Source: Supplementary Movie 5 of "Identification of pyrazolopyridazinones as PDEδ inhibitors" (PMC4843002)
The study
The authors work on small molecules designed to bind the prenyl-binding pocket of PDEδ, a protein that helps keep Ras proteins at the plasma membrane. They test a new compound, Deltazinone 1, beside an older one, Deltarasin, in human pancreatic cancer cell lines.

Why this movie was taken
It is one of six long time-lapse movies that accompany impedance-based growth measurements. Two cell lines that differ in their dependence on oncogenic KRas (PANC-1 and Panc-Tu-I) were each filmed with DMSO vehicle, 5 µM Deltarasin or 10 µM Deltazinone 1. This one shows PANC-1 cells, which carry KRas G12D, given 10 µM Deltazinone 1 immediately before filming began. It is a single greyscale field that looks like transmitted light; no fluorescent marker is mentioned. There are 72 frames, and the printed clock runs from 00:00 to 71:00 (hours), about one frame per hour. No scale bar is seen in the frames supplied, and the pixel size is not given.

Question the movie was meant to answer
How do the number, shape and survival of PANC-1 cells behave over three days in this compound?

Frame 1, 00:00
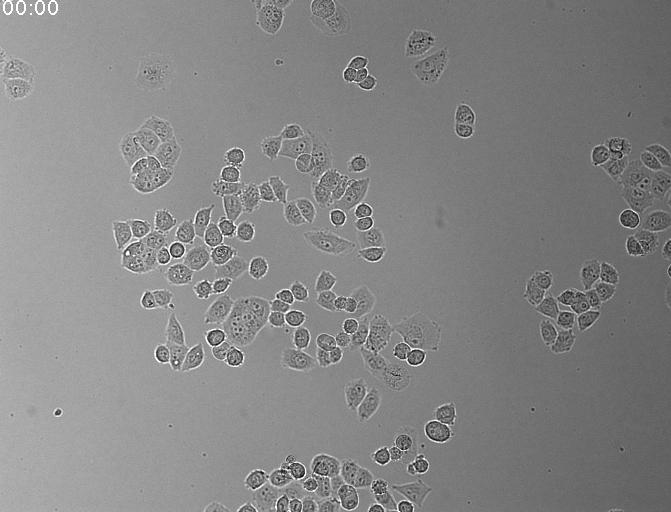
PANC-1 cells are human pancreatic ductal carcinoma cells that grow attached, in epithelial-like islands. Their KRas G12D tends to stay GTP-bound, feeding growth and survival pathways such as MAPK, but it signals well only from the plasma membrane. From other work, PDEδ shields KRas's farnesyl tail in the cytosol, Arl2-GTP releases it at internal membranes, and recycling-endosome traffic returns it to the cell surface. Deltazinone 1 should occupy PDEδ's prenyl pocket, letting KRas leak onto endomembranes over time. The test is whether these cells then stop dividing or die; PANC-1 is often classed as KRAS-independent, and clones lacking KRAS survive [PMC5653666], so they may tolerate it.

The compound has only just been added, so this is effectively the baseline. The population is sparse and clustered, with ample free substrate to grow into. Many cells are adherent and spread, polygonal against their neighbours, with nuclei and nucleoli visible. Others are compact and refractile, probably not yet fully spread or rounded for division; one frame cannot separate these from detaching cells. One broad cell carries a central dark bar that may be a metaphase plate, although mitotic cells usually round up. A few broad, smooth-edged territories hold several nuclei. They may be compact colonies whose borders are faint in transmitted light, or multinucleate giants from failed divisions or fusion; either way they cannot be blamed on the drug. Widespread blebbing or fragmentation is not evident.

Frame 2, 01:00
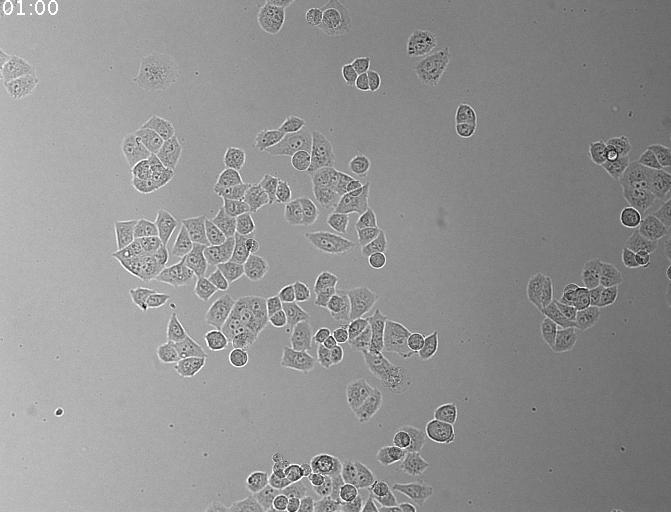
The PANC-1 cells are spreading and knitting into epithelial sheets. In the left island, compact cells with rough edges have flattened within the hour into polygons with smooth borders and clear nuclei, meeting neighbours along straight junctions. So many of the round cells at baseline were only incompletely spread. Probably integrin adhesions and actin-driven lamellipodia are pulling them flat while cadherin contacts tighten. Recovery from medium change and cooling when the compound was added is a likely trigger: PANC-1 cells given only DMSO also lose their rough edges in their first hour, so this spreading need not involve the drug.

A minority stay round and refractile, either mitotic or poorly attached. Near the lower edge, a small cluster of bleb-like bodies suggests one dying cell, too isolated to indicate a drug response. The broad cell with the dark bar remains flat and undivided, and the bar has given way to scattered dark granules, which weakens the metaphase reading. KRas location is not visible here.

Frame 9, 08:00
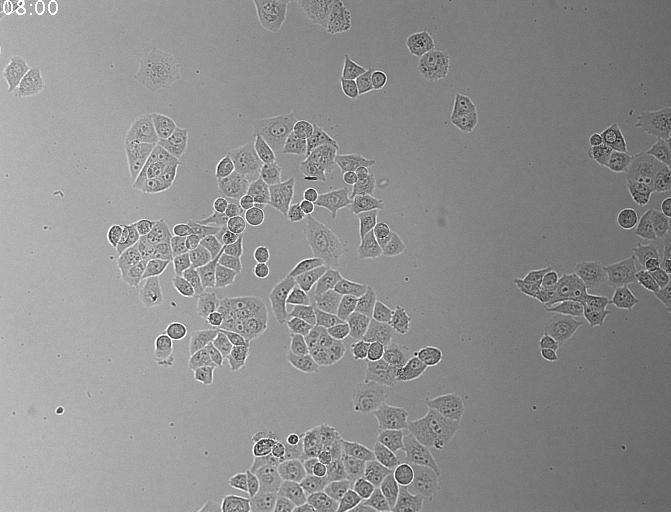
The PANC-1 cells are still completing mitosis and rearranging their epithelial islands eight hours into Deltazinone 1. At the right edge of the central group, one round cell becomes two between 01:00 and 02:00, and these daughters later flatten. A lone teardrop-shaped cell is replaced by two touching round cells between 07:00 and 08:00, probably a division. Below the central group, another cell is round at 05:00 and two at 06:00, and by 07:00 the pair has flattened against a neighbouring many-nucleus territory. So some of the persistent round cells were mitotic, and their daughters re-adhere quickly.

Not every rounded cell divides. In an isolated pair near the top, one cell contracts to a dark ball between 04:00 and 06:00, then begins to spread again by 08:00 as a single cell, perhaps an abortive mitosis or a temporary loss of adhesion.

These divisions do not yet test KRas dependence: growth signalling acts mainly in G1, and cells dividing now were probably past that commitment point when the drug arrived.

Cells in the central and lower groups also crawl, spread and close gaps, forming more continuous sheets, so adhesion and actin-driven motility persist. Granular, blebbed bodies remain in the lower island, but death has not become widespread.

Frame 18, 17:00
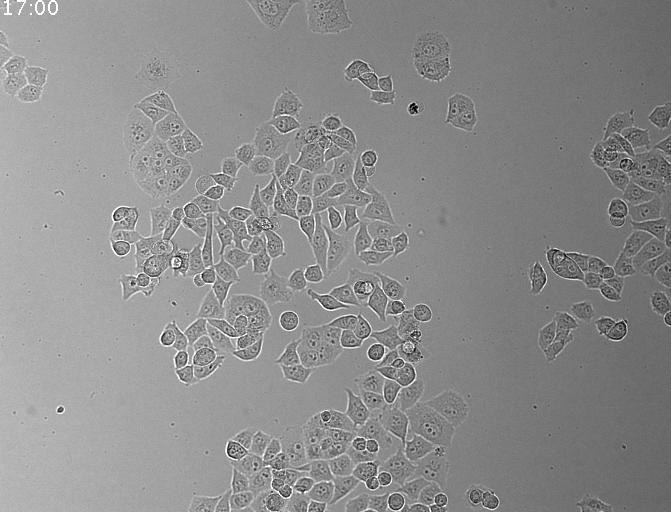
The PANC-1 population keeps growing through 17 hours of Deltazinone 1. The clearest case is an isolated pair at the upper left edge: its cells round up in succession from about 10:00, and by 12:00 four cells lie in a chain, which then flatten. Paired round cells also appear in the central gap at 16:00 and begin flattening by 17:00, so cytokinesis and re-adhesion still work. S and G2 typically last 10 hours or more, so even the later divisions may have been committed before exposure; an absence of G1 arrest is not yet shown.

The compact lower-central island loosens as cells elongate and crawl into gaps, which qualifies my earlier picture of steadily tightening sheets. This probably reflects actin-driven motility with remodelled junctions.

The many-nucleus territories persist. The central one draws in to a smooth-edged dome by 15:00 with faint outlines around its nuclei, as a tightly cohesive colony would, although one multinucleate cell is not excluded. Scattered bright-cored cells within islands may be dying, vacuolated or engulfed by neighbours, but most cells remain attached and intact, arguing against rapid, widespread toxicity.

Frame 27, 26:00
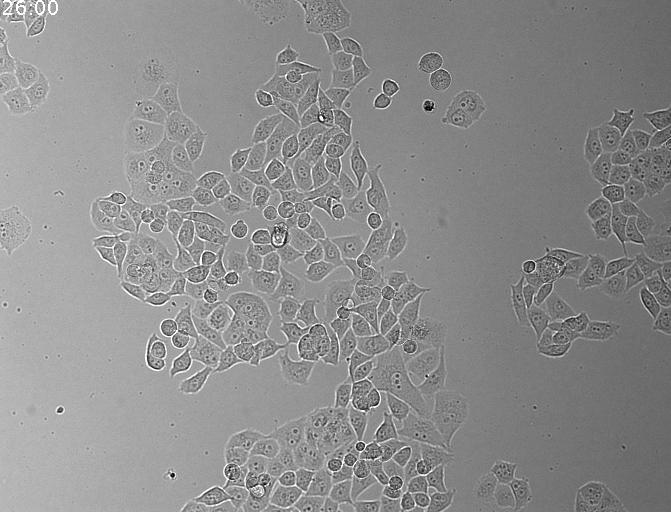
The PANC-1 cells keep dividing and crawling through 26 hours, now turning separate islands into one network. An isolated round pair at the lower right becomes four flattened cells by 25:00. A lone cell in the central gap stays round from 16:00 to 20:00, is two touching round cells at 21:00 and two small spread cells by 22:00. Because S and G2 usually last well under a day, some of these divisions probably began with S-phase entry after exposure. That weakens the case for a complete G1 arrest, though slowing cannot be judged from these few cells.

Some rounding is prolonged. In the isolated upper pair, the lower cell is round by 18:00 and its partner by 24:00, and both are still undivided at 26:00, suggesting delayed mitosis or weak adhesion.

In the right-hand of the two central many-nucleus territories, a single round cell with a central bar stands out at 23:00 and is two by 24:00 while the neighbouring nuclei stay in interphase. At 25:00–26:00 borders separate the members of the group as it heaps into a lobed cluster. Nuclei sharing one cytoplasm usually divide together, so this looks like a compact colony of separate cells rather than one giant cell.

New cells and migrating strands fill gaps and bridge to the lower island. A few bright or shrunken bodies are probably dying cells, but losses remain sporadic.

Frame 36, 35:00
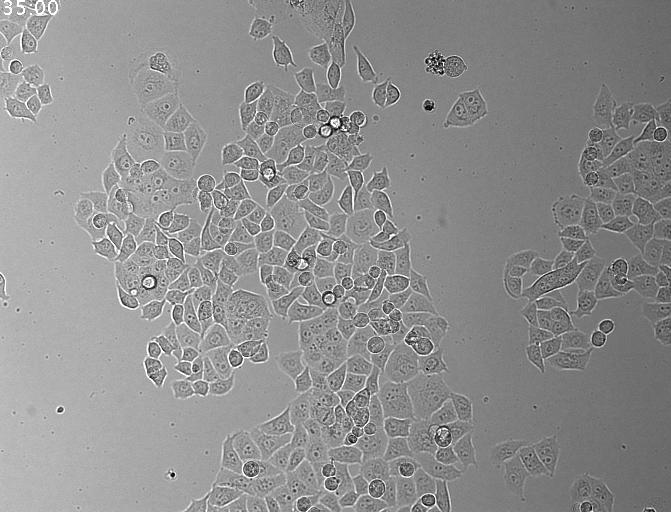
The PANC-1 cells are still proliferating at 35 hours, and some have now run a whole cell cycle in Deltazinone 1. At the upper left edge, two of the four sister cells born by 12:00 divide again, one at 30:00–31:00 and its neighbour at 32:00–33:00. Their cycles of about 19 and 21 hours, including all of G1, ran in the presence of compound, which argues directly against complete G1 arrest. At the free edge of the right-hand island, a cell rounding at 34:00 is two by 35:00. Small polygonal cells now fill many gaps in the central sheet and lower-left cluster, through division and crawling.

The lobed cluster re-spreads between about 28:00 and 32:00 into one smooth-edged territory with more nuclei than before and only faint internal borders. So a compact colony can look like a multinucleate giant once its cells flatten together.

In the isolated upper pair, one cell breaks into bleb-like fragments between 34:00 and 35:00, an apoptosis-like collapse after about ten hours of rounding; its partner stays round. Bright refractile bodies are somewhat more numerous, some probably dying cells lifted above the sheet, others perhaps mitotic. Death is rising modestly; bright bodies of this kind also appear in DMSO-treated PANC-1 cells, so the drug need not be the cause.

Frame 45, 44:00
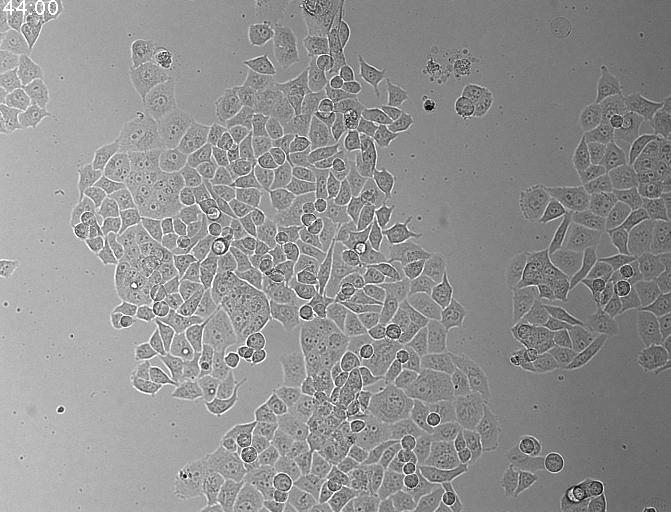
The PANC-1 cells are still dividing at 44 hours of Deltazinone 1, and the islands keep getting denser. In the isolated lower-right group, whose four cells were all present by 25:00, one round cell at 40:00 becomes two touching cells by 41:00; a second is round at 42:00 and two flat cells by 43:00; a third has rounded by 44:00. Such near-synchrony is expected of closely related cells. Beside the central many-nucleus territory, three round cells become four between 42:00 and 43:00, probably by division. In the small compact group at the upper right, individual cells also round up and are replaced by spread cells (40:00–42:00), and another rounds at 44:00, so it is a colony whose members cycle separately. The lower island's outer margin advances over bare substrate. Cell-cycle entry and crawling therefore continue, perhaps because KRas output is only partly reduced or other pathways support growth; neither is measured here.

The surviving partner of the isolated upper pair fragments between 39:00 and 40:00, about 21 hours after it rounded, leaving two patches of apoptotic-like bodies. A shared defect or prolonged mitotic arrest could explain both. Within the sheet, bright refractile bodies are fewer than at 35:00, so the modest rise in death I suggested is not sustained. Some may have detached, though, so their disappearance does not prove recovery.

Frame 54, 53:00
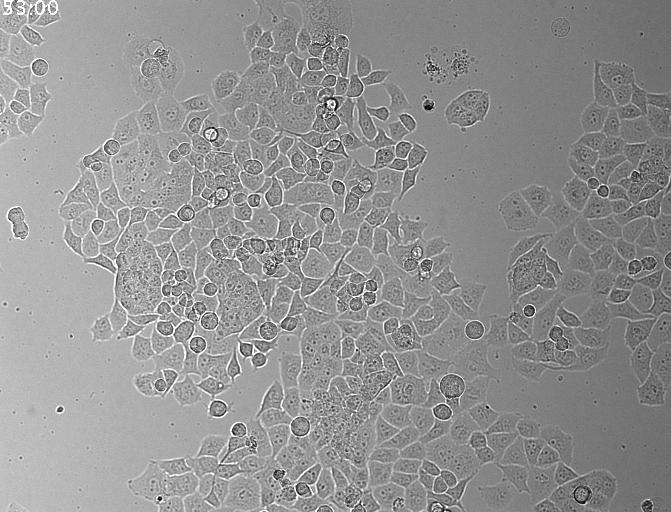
The PANC-1 cells are still completing mitosis at 53 hours, and crowding now shapes the sheet more than free space does. The clearest division is a solitary cell at the far left edge: it is flat at 50:00, fully round by 52:00 and pinched into a dumbbell at 53:00, as expected for cytokinesis. It has no neighbours, so contact is not required for cycling.

In the central sheet, clusters of small round cells build up around the many-nucleus territories from about 48:00 and persist to 53:00. Some are probably recent daughters with little substrate to re-spread on, though weakened adhesion or early death could look similar. The left territory becomes granular and its nuclei indistinct while curved cell outlines appear across it, best explained by a colony whose cells are packing and overlapping.

At the upper right, one round cell of the small compact group is two at 45:00, and both flatten back within the group's smooth outline by 47:00. Cells at the margins advance until the central sheet nearly meets the right-hand island. In the lower right, a broad group of nuclei carries a persistent, granular round body, either a rounded cell on or inside it, or a vacuole. Widespread fragmentation is still absent.

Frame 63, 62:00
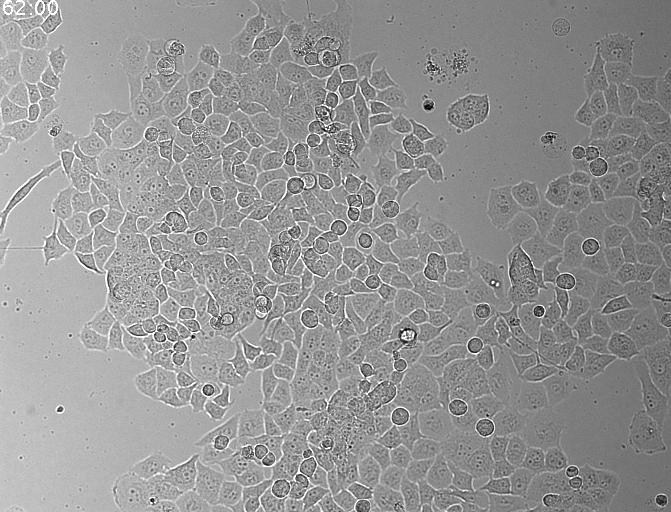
The PANC-1 cells keep proliferating at 62 hours, and their islands are merging into one sheet. On the facing edge of the right-hand island, a flat cell rounds by 55:00, is two touching round cells by 56:00, and these re-flatten by 58:00. The far-left dividing cell yields two flat daughters within an hour. Both then elongate and crawl toward the central sheet: one reaches its margin by about 57:00 and later trails a long thin process, and the other becomes a long spindle that touches the margin by 62:00. Motility and contact formation therefore persist.

Many of the small round cells crowded above and beside the central many-nucleus territory flatten into polygons by about 58:00, favouring recent daughters over early death, although several remain round. The left territory stays granular for nine hours with cell outlines crossing it, so packed, overlapping cells fit better than a shared mitosis. The round body in the lower-right group widens to an oval at 55:00 and by 56:00 has flattened in place into a granular area. That suggests a rounded cell re-spreading among its neighbours, without visible cleavage.

Isolated fragmenting bodies remain, including one in open space beside the right-hand island from 59:00, but death is not spreading. The cells tolerate this exposure.

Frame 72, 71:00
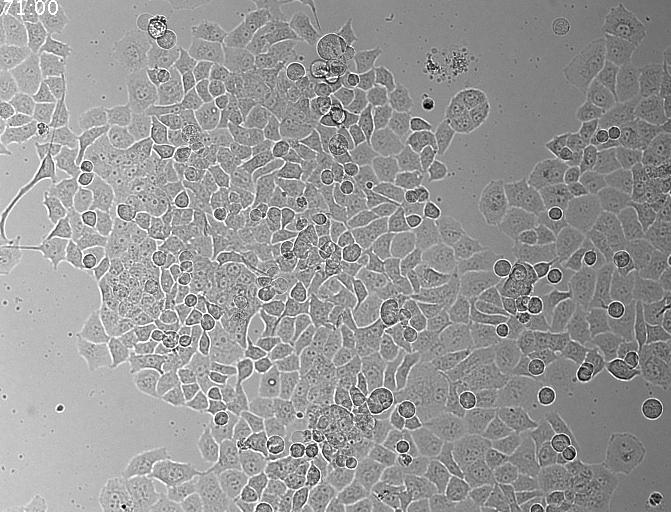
The PANC-1 cells are still dividing and crawling at the end of three days, so continued Deltazinone 1 exposure has not produced complete arrest or mass death. At the lower-left margin of the central sheet, a rounded cell at 64:00 is two touching cells by 65:00, which flatten by 68:00. Along the right-hand island's upper edge, a cluster of about five round cells at 66:00 thins as most re-flatten, probably after divisions, and a neighbour that is round at 70:00 is two by 71:00.

At the top, a broad, possibly multinucleate cell contracts into a large round body between 69:00 and 70:00, leaving thin retraction fibres, either entering mitosis or losing adhesion. Round cells also gather around the right-hand island's compact group, and without visible cleavage, daughters and loosening cells look alike.

A bright refractile pair beside the central many-nucleus territory is reduced to one bright body by 67:00 and gone by 69:00, perhaps detached, and an upper-left cell balloons and becomes granular, consistent with death. Bright refractile bodies become somewhat more frequent in the last hours, but such losses stay local. Compensation by other pathways could explain this tolerance; PANC-1 clones lacking KRAS do survive, though they grow more slowly [PMC5653666]. Incomplete KRas displacement is another possibility. Distinguishing them requires KRas localisation and signalling data.

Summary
PANC-1 cells grow as adherent epithelial islands. KRas G12D signals mainly from the plasma membrane, and blocking PDEδ's prenyl pocket should gradually mislocalise it. Despite Deltazinone 1, the population expanded for three days.

Compact cells first flattened and joined neighbours (00:00–01:00), probably recovering from handling, since DMSO-treated cells do the same. They then repeatedly rounded, divided and re-spread, with clear divisions at 01:00–02:00, 34:00–35:00, 52:00–53:00 and 64:00–65:00. Two sisters born by 12:00 divided again at 30:00–31:00 and 32:00–33:00, so whole cycles of about 19–21 hours, G1 included, ran in the compound; complete G1 arrest is excluded for these cells. Crawling and division joined the central and lower islands by 35:00 and largely merged them with the right-hand island by 71:00. As space shrank, small round cells crowded around compact many-nucleus territories from about 48:00, and many re-flattened by 58:00.

Death stayed local: an isolated pair fragmented at 34:00–40:00, and other bright or ballooning cells were probably dying. Incomplete KRas displacement or compensating pathways could explain this tolerance, but neither is visible. From other work, Arl2-GTP can eject Deltazinone 1 from PDEδ, and its metabolic stability is poor [PMC11181323]; PANC-1 clones lacking KRAS survive [PMC5653666].

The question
The movie answers this largely. Number: cells increase roughly three- to fourfold (about 170–190 at the start, about 600 at 71:00, by approximate automated count), mostly through division, although crawling across the field edges also contributes. The same count in the DMSO field gives about 150 to 590, so no strong slowing is evident. Shape: most cells become flat, tightly packed polygons. Round cells persist throughout, many of them mitotic, and a few margin cells elongate. Survival: most cells remain intact and attached, with scattered losses (35:00, 53:00, 71:00) and no mass detachment; DMSO-treated cells also shed bright bodies.

Panc-Tu-I cells given the same compound behave very differently: their islands retract, become granular and cover less area by 71:00 (about 0.4 falling to 0.3 of the field), while with DMSO they spread (about 0.4 to 0.8). That contrast fits their greater KRas dependence. Each condition is one field, so small growth differences cannot be tested, and none of the movies shows where KRas is or what ERK does.

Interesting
Many-nucleus territories look like multinucleate giants but are probably compact colonies. In one, a single cell divides at 23:00–24:00 while its neighbours stay in interphase, borders appear as the group heaps up at 25:00–28:00, and it then flattens into a smooth-edged territory by 32:00. Similar territories occur with DMSO. Confidence is good for this one and moderate for the others; membrane and histone reporters would settle it.

The isolated upper pair behaves abnormally. One cell contracts at 04:00–06:00 and re-spreads undivided. Later the cells round at about 24:00 and 18:00 and fragment at 34:00–35:00 and 39:00–40:00, after about 10 and 21 hours. They may share a mitotic defect, or both may have lost survival signals from adhesion. Death is fairly certain; its cause is not. Cyclin B and caspase reporters, and replating on stronger matrix, would test this.

A small, isolated group at the upper right shows how such a colony forms. It is two cells with a septum at 00:00; members round up and divide singly at 40:00–42:00 and 44:00–45:00, and the later daughters flatten back within one smooth outline by 47:00. By 71:00 it is a rounded body with visible internal borders. Imaging E-cadherin and actin would show whether tight junctional tension keeps it compact.

